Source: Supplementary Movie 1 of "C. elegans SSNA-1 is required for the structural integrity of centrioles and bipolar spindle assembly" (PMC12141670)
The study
The authors identify the worm relative of SSNA1, a small filament-forming, microtubule-binding protein, and use tagging, gene deletion and imaging of early embryos to ask where it is and what it does in dividing cells.

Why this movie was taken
It is part of the basic description of where SSNA-1 is found, following it live rather than in fixed embryos. A living embryo carries SSNA-1 tagged at its own gene with the red fluorescent protein wrmScarlet (magenta); this tag lowers embryo survival by about 30%, so it partly disturbs the protein. GFP::histone H2B (DNA) and γ-tubulin::GFP (centrosomes) share the green channel. ssna-1 is not deleted here. The view is a single panel, a side view of one blastomere, ABpl, as it divides; parts of neighbouring cells may be in view. Spinning disk confocal. No clock or scale bar is visible in the first and last frames supplied, and the frame interval is not stated.

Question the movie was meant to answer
Does the distribution of SSNA-1 change as the cell goes through division, and if so when and where relative to the DNA and centrosomes?

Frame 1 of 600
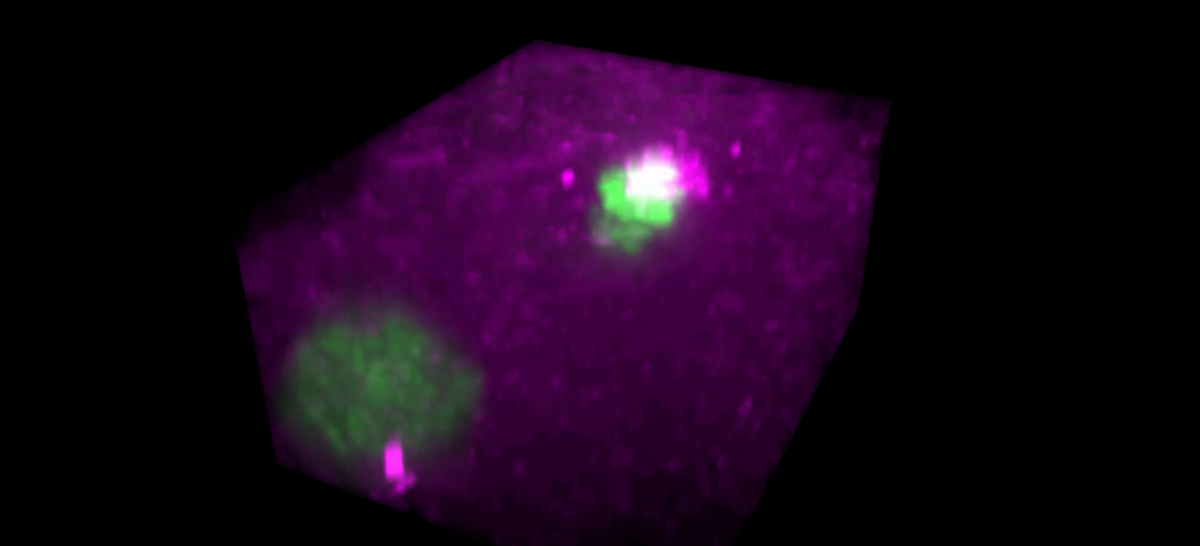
The system is an early C. elegans blastomere, ABpl, in an embryo whose cells cycle rapidly between DNA replication and mitosis with almost no gap phases. Each centrosome is a centriole pair inside a pericentriolar matrix that recruits γ-tubulin and nucleates microtubules. In worm embryos generally, this matrix grows before mitosis, two centrosomes organise the spindle, and the matrix is dismantled as the cell exits. SSNA-1 binds microtubules and self-assembles into filaments, so the movie asks whether it keeps a fixed place at the centrosome or is redistributed through this cycle. Its tag partly impairs it.

Two cell-cycle states are already visible. One nucleus is large, round and evenly filled with dim histone, so its chromatin is decondensed; a short SSNA-1 rod sits at its edge without obvious γ-tubulin, perhaps a centrosome with little matrix. The other cell's histone is packed into a bright, lumpy mass, indicating mitotic condensation, although its exact stage is unclear from this angle. There SSNA-1 is abundant, overlapping the GFP signal and extending beyond it as a ragged cluster, with separate puncta in the cytoplasm. The overlap is probably a centrosome, but shared GFP and projection of depth leave this uncertain. Which cell is ABpl also remains to be established.

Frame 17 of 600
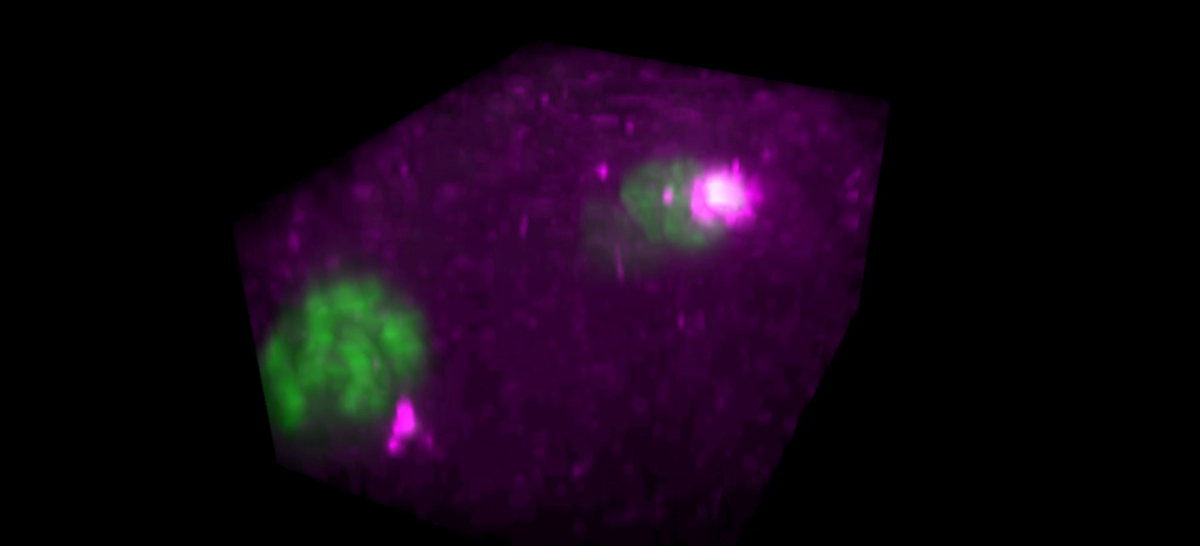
The two cells are moving through opposite ends of mitosis. In the cell with the compact chromatin, the histone mass has loosened into a larger, rounded, much dimmer nucleus, so this cell is exiting mitosis and its chromosomes are decondensing. The earlier condensed mass was therefore probably late-mitotic chromatin. In the other cell, histone has sharpened into brighter cords within a still-round territory, the mark of prophase condensation. Because that nucleus brightened, bleaching cannot easily explain the fading in its neighbour.

As the exiting nucleus separates from the SSNA-1 cluster, the GFP-positive core stays with SSNA-1 beside it, supporting a centrosome still rich in γ-tubulin. SSNA-1 surrounds this core as a ragged shell, so matrix breakdown, if begun, is incomplete. In the prophase cell, SSNA-1 remains a compact focus with small satellites beside the nucleus. A small, dim GFP body now stands out around it, so this is probably a centrosome beginning to gather γ-tubulin for its own division. Which cell is ABpl is still unsettled.

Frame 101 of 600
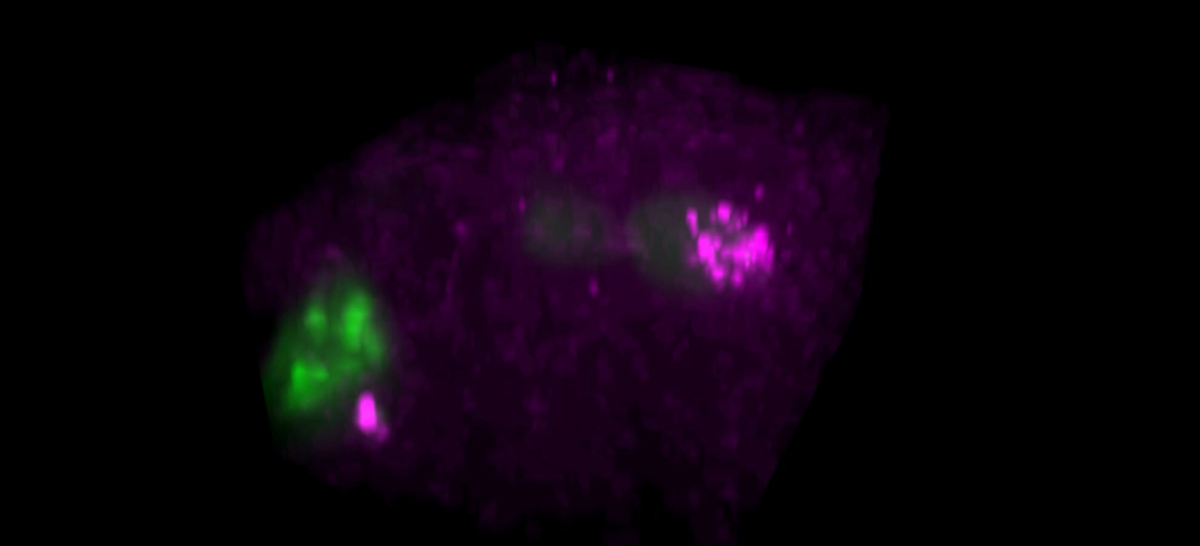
The exiting cell is dismantling its centrosome matrix, but SSNA-1 outlasts it. The γ-tubulin core first shrinks to a dim, irregular body among the SSNA-1 spots and then breaks into a few faint specks, while SSNA-1 stays bright and its shell loosens into a wider cluster of separate puncta around a sparser middle. Bleaching cannot explain this, because the neighbour's histone stays bright. SSNA-1 assemblies therefore do not need an intact γ-tubulin core to persist. In worm embryos, dephosphorylation and cortical pulling on microtubules break up the matrix (PMC5829501), and γ-tubulin complexes rupture into packets (PMC6684319). That pulling probably spreads the SSNA-1 pieces too. This nucleus has become round, pale and smooth, consistent with decondensation. A second pale nucleus beside it may be its sister, though no cluster is visible on its far side.

The other cell has advanced into late prophase, its histone coarsening into a few bright clumps. Its SSNA-1 satellites have mostly drawn into one compact rod. The GFP body around that rod grows larger and rounder, as expected of a centrosome maturing before spindle assembly.

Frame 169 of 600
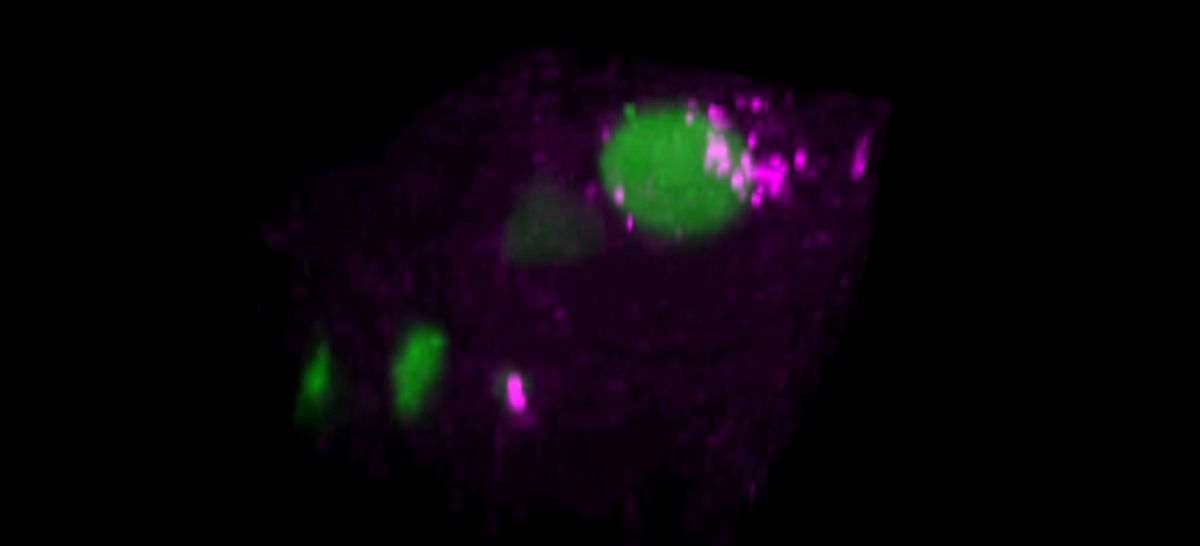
The prophase cell has gone through metaphase into anaphase, and its SSNA-1 stays compact at a spindle pole throughout. Its histone gathers into a plate and then splits into two parallel masses. The SSNA-1 focus ends farther from the chromatin, as spindle elongation predicts. The γ-tubulin body around it brightens into metaphase and weakens in anaphase. The opposite pole is not visible.

The neighbouring cell is in interphase. Its nucleus swells and its histone signal rises strongly, consistent with nuclear import and probably DNA replication. Its SSNA-1 also brightens at first, so a shallower position may contribute. SSNA-1 spreads as puncta and streaks across the nuclear surface, then becomes patchier and more concentrated on one side, perhaps carried by microtubule motors; depth blur probably lengthens the streaks. A small GFP spot appears over the nucleus and ends at its margin, away from the main SSNA-1 group. It could be one of two newly separating centrosomes. The other pale nucleus barely brightens, but it is cut off and may lie deeper. ABp divides along the left-right axis (PMC6684319), so it could still be a sister.

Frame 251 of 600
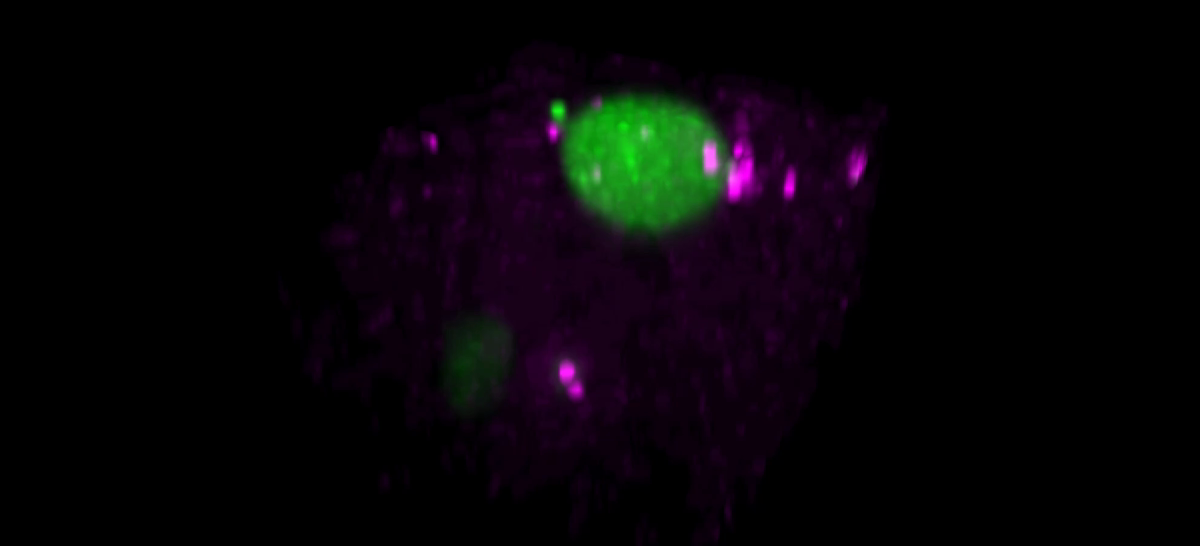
The brightly labelled interphase nucleus is probably entering prophase. Its histone signal changes from smooth to grainy, with brighter specks and streaks that suggest early condensation. SSNA-1 gathers as this happens: the many puncta scattered over the nucleus become fewer and coarser, with most at one end. They may merge or be carried along microtubules toward a centrosome, but the total signal also falls, so loss or bleaching probably contributes. The compact GFP spot travels step by step around the nuclear margin toward the opposite end and brightens, with SSNA-1 beside it. Such movement fits a centrosome separating from its partner while gaining γ-tubulin, and makes a histone fragment unlikely. This cell is now the better candidate for ABpl.

The other cell is in telophase. Its visible daughter nucleus rounds and fades as chromatin decondenses; its sister leaves view. The SSNA-1 rod resolves into two adjacent foci, perhaps as the centrioles separate, while the γ-tubulin halo stays faint. No ragged SSNA-1 shell forms, so that broad dispersal is not seen at every mitotic exit.

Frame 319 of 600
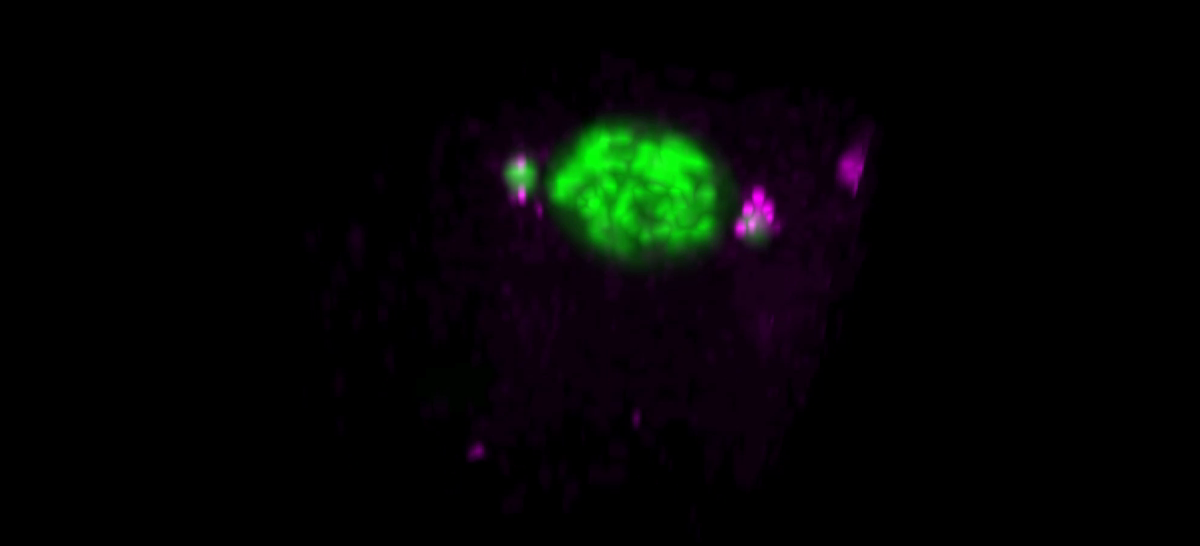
The brighter cell is now firmly in prophase, building a spindle pole at each end of its nucleus and making it the likely ABpl. Its histone goes from grains to threads to thick, bright cords, while a smooth oval haze still surrounds them, so the nuclear envelope is probably not yet fully broken down. The migrating GFP spot enlarges and rounds up opposite a newly visible GFP core, so both are almost certainly centrosomes recruiting γ-tubulin.

SSNA-1 gathers at these poles as condensation proceeds. Puncta over the nucleus disappear, and those near one pole pack around its core as a cluster of distinct spots. The other pole gains only a few, flanking or overlapping its γ-tubulin, although it carries about twice as much γ-tubulin signal as the SSNA-1-rich pole. SSNA-1 amount therefore does not simply follow matrix size. Dynein-driven transport along growing asters could collect the puncta, but widely spaced time points prevent tracking, and loss remains possible. The inequality may reflect where the pieces were scattered.

The other cell's nucleus and SSNA-1 pair fade, perhaps by leaving the imaged depth.

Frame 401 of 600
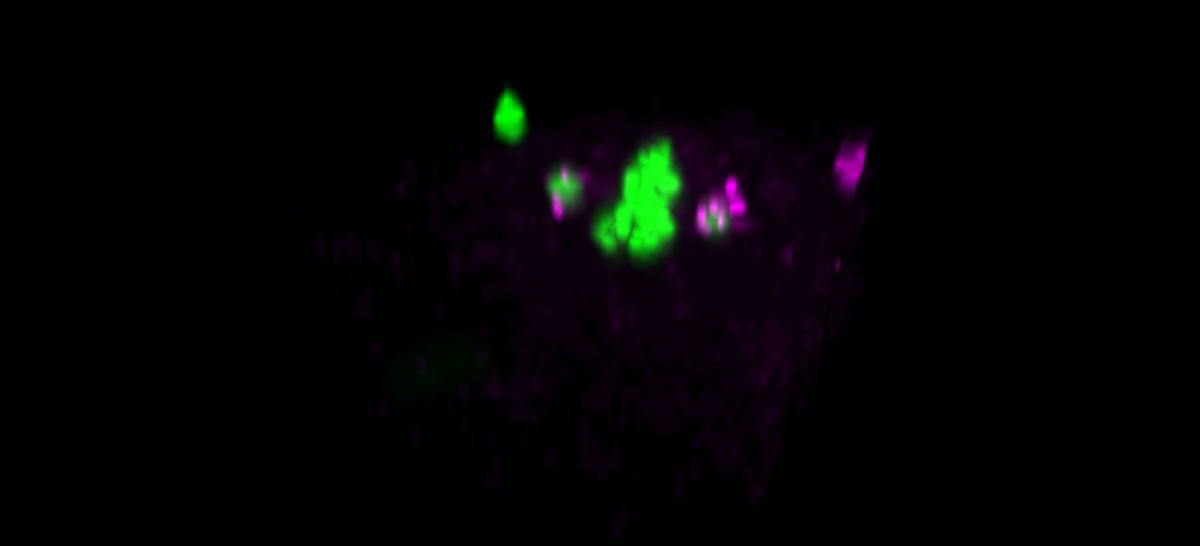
The likely ABpl has entered prometaphase and is gathering its chromosomes toward a metaphase plate. Its histone first resolves into separate thick bars inside a fading oval haze, then packs into a lumpy mass across the axis between the poles, with one clump still out of line. The haze is gone by then, so unbound histone has probably escaped through a permeable nuclear envelope. The poles draw closer by about a third in this view as the nucleus stops holding them apart and microtubules capture the chromosomes.

SSNA-1 remains at the poles, with none obvious on the chromosomes or between them. At the richer pole, puncta surround and overlap γ-tubulin, while a bright group trails on the side away from the chromatin; the other pole keeps only a few, despite still having more γ-tubulin. Puncta change arrangement without fusing into a smooth shell, suggesting mobile satellites tethered around the matrix rather than a fixed scaffold.

A compact histone mass comes into the imaged volume beside the SSNA-1-poorer pole. No SSNA-1 cluster accompanies it, and it is much smaller than ABpl's chromatin, so it may be a polar body, although a clipped neighbouring nucleus is not excluded.

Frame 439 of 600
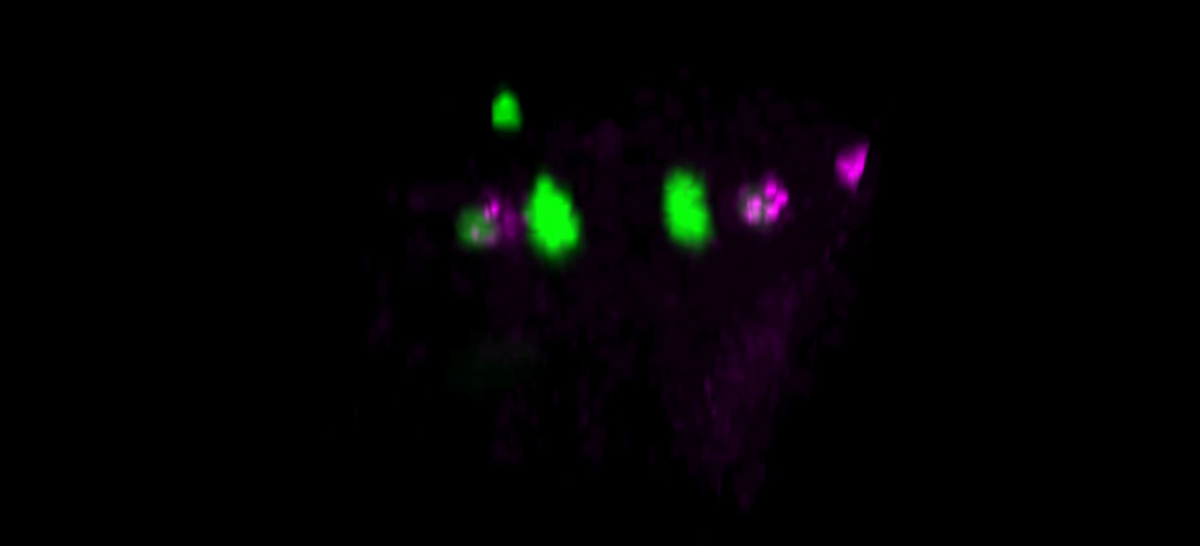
ABpl completes chromosome alignment and enters anaphase, while its SSNA-1 stays with the centrosomes. Its histone mass first smooths into one compact metaphase plate, with the stray clump incorporated, then splits into two parallel sister sets. The poles move far apart while the distance from each pole to its chromatin shortens only by about a fifth, so spindle elongation does most of the separating, probably through cortical dynein pulling on astral microtubules.

SSNA-1 puncta rearrange around the poles. At the richer pole, the tail that lay away from the chromatin is gone by metaphase, when a short string points toward the plate; in anaphase the puncta form a compact, patchy shell around γ-tubulin. From metaphase to anaphase the poorer pole's SSNA-1 signal rises by about two-thirds without a matching γ-tubulin gain, so it is still accumulating SSNA-1. The richer pole only regains its prometaphase level. Fainter SSNA-1 lies on the poorer pole's chromatin side, so some is within the half-spindle, perhaps on microtubules. None is obvious between the separating chromosomes. The inequality between poles persists, and dispersal has not begun.

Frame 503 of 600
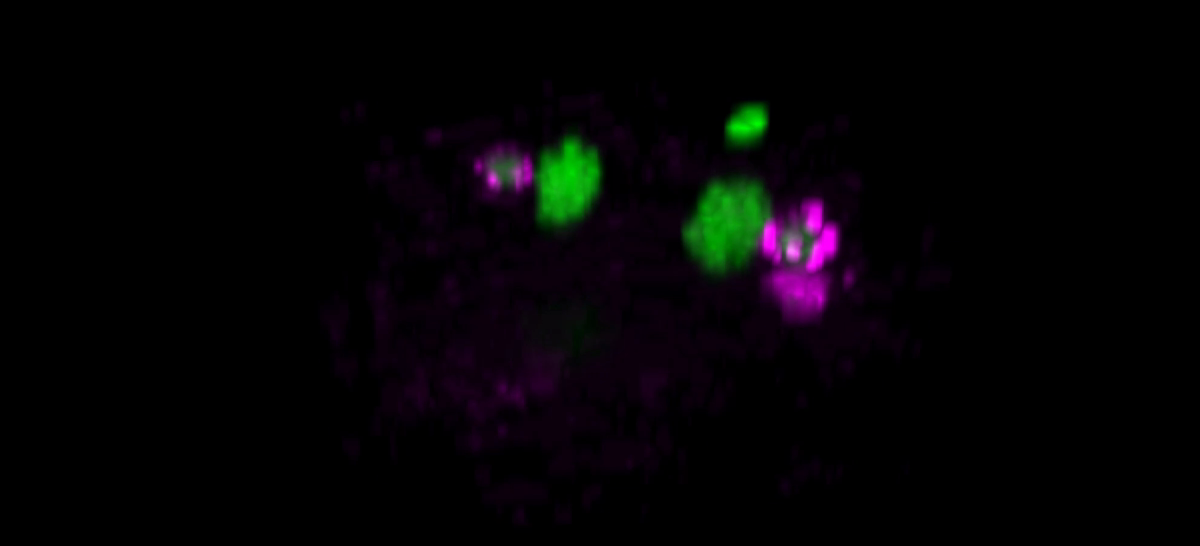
ABpl begins to leave mitosis, while SSNA-1 reorganises into broken shells around both centrosomes. The sister chromatin sets move about a third farther apart and become dimmer, larger and grainier, signs of early telophase decondensation, but they remain flattened ovals. Each centrosome keeps nearly the same distance from its chromatin. The recorded volume then starts to turn, so the later rounder nuclei and closer centrosomes are effects of viewing angle.

The SSNA-1 signal rises by about half at both poles. At the richer pole it coarsens into large, separated pieces around a γ-tubulin remnant, with one spot inside, perhaps near the centrioles. The poorer pole gains a thin ring of puncta even as its γ-tubulin falls, although the inequality remains. This resembles the first exiting cell's ragged shell and suggests that loosening matrix pulls SSNA-1 outward while pieces grow, merge or are still arriving; wide dispersal has not occurred.

A smoother SSNA-1 patch from the volume's edge swings beside the richer pole; it lacks γ-tubulin and probably belongs to a neighbour. The small histone mass stays compact while ABpl's chromatin loosens, so a polar body is likely.

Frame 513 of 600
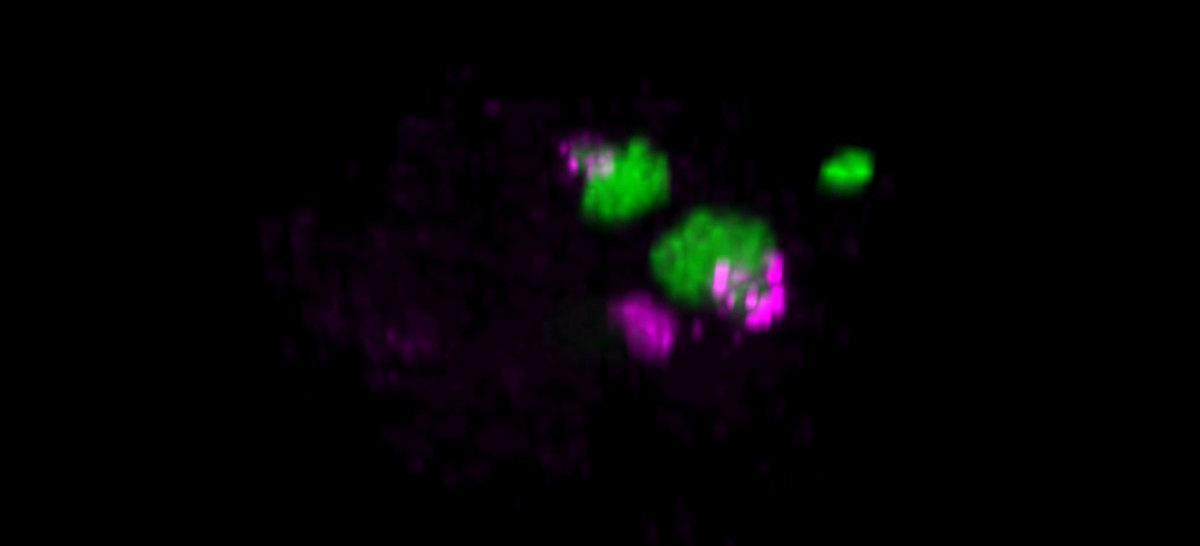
ABpl shows no biological progress here: it is held at one moment of early telophase while the recorded volume is turned. Structures at different depths slide past one another together, while the nuclei keep their histone grain and the SSNA-1 pieces keep their number and arrangement. The daughter nuclei therefore are not approaching each other, and the centrosomes are not moving onto them. The apparent nuclear widening is what flattened chromatin plates should show as they turn face-on.

The new angle does clarify the anatomy. At the richer pole, SSNA-1 still forms separate pieces around faint γ-tubulin, with a spot between them, so the broken shell is probably a real three-dimensional arrangement and the spot probably lies inside it. The poorer pole keeps fewer, weaker pieces, so its deficit is not simply a matter of viewing angle. The smoother SSNA-1 patch swings clear of the richer pole, so it lies at another depth, supporting its assignment to a neighbour. The compact histone mass also separates from both nuclei, which fits a polar body.

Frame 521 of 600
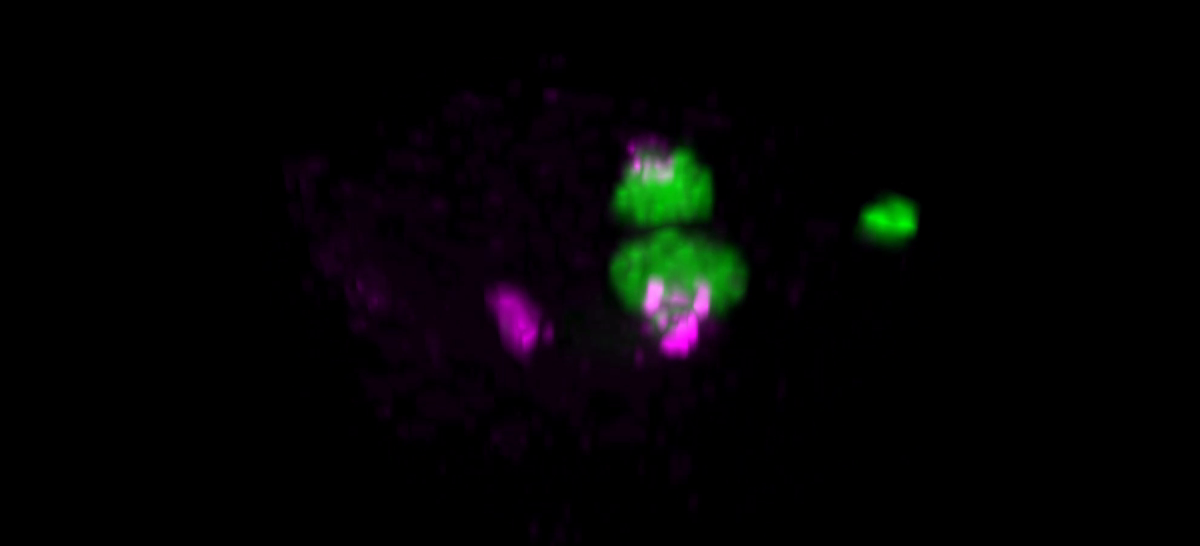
ABpl still makes no visible progress through telophase. Its nuclei and SSNA-1 pieces keep their grain, number and brightness while structures at different depths slide past one another, so the recorded volume is still being turned. This angle looks steeply along the division axis, shrinking the daughters' apparent separation to about half its value before the turn. The narrowing gap is therefore foreshortening, not a return toward each other.

Both nuclei now show broad faces, as expected of flattened anaphase plates seen more nearly face-on, and each centrosome overlaps its own nucleus in projection. At the richer pole, SSNA-1 looks like an open basket. Two pieces flank the centrosome over the nucleus, a large mass caps the side that projects beyond it, and smaller spots lie between. This supports separate clusters around the remaining matrix rather than a continuous shell, although this angle does not show which pieces truly face the nucleus and poor depth resolution probably lengthens them. The poorer pole keeps only small, weak pieces. The smooth SSNA-1 patch now lies well away from both nuclei, further favouring a neighbour.

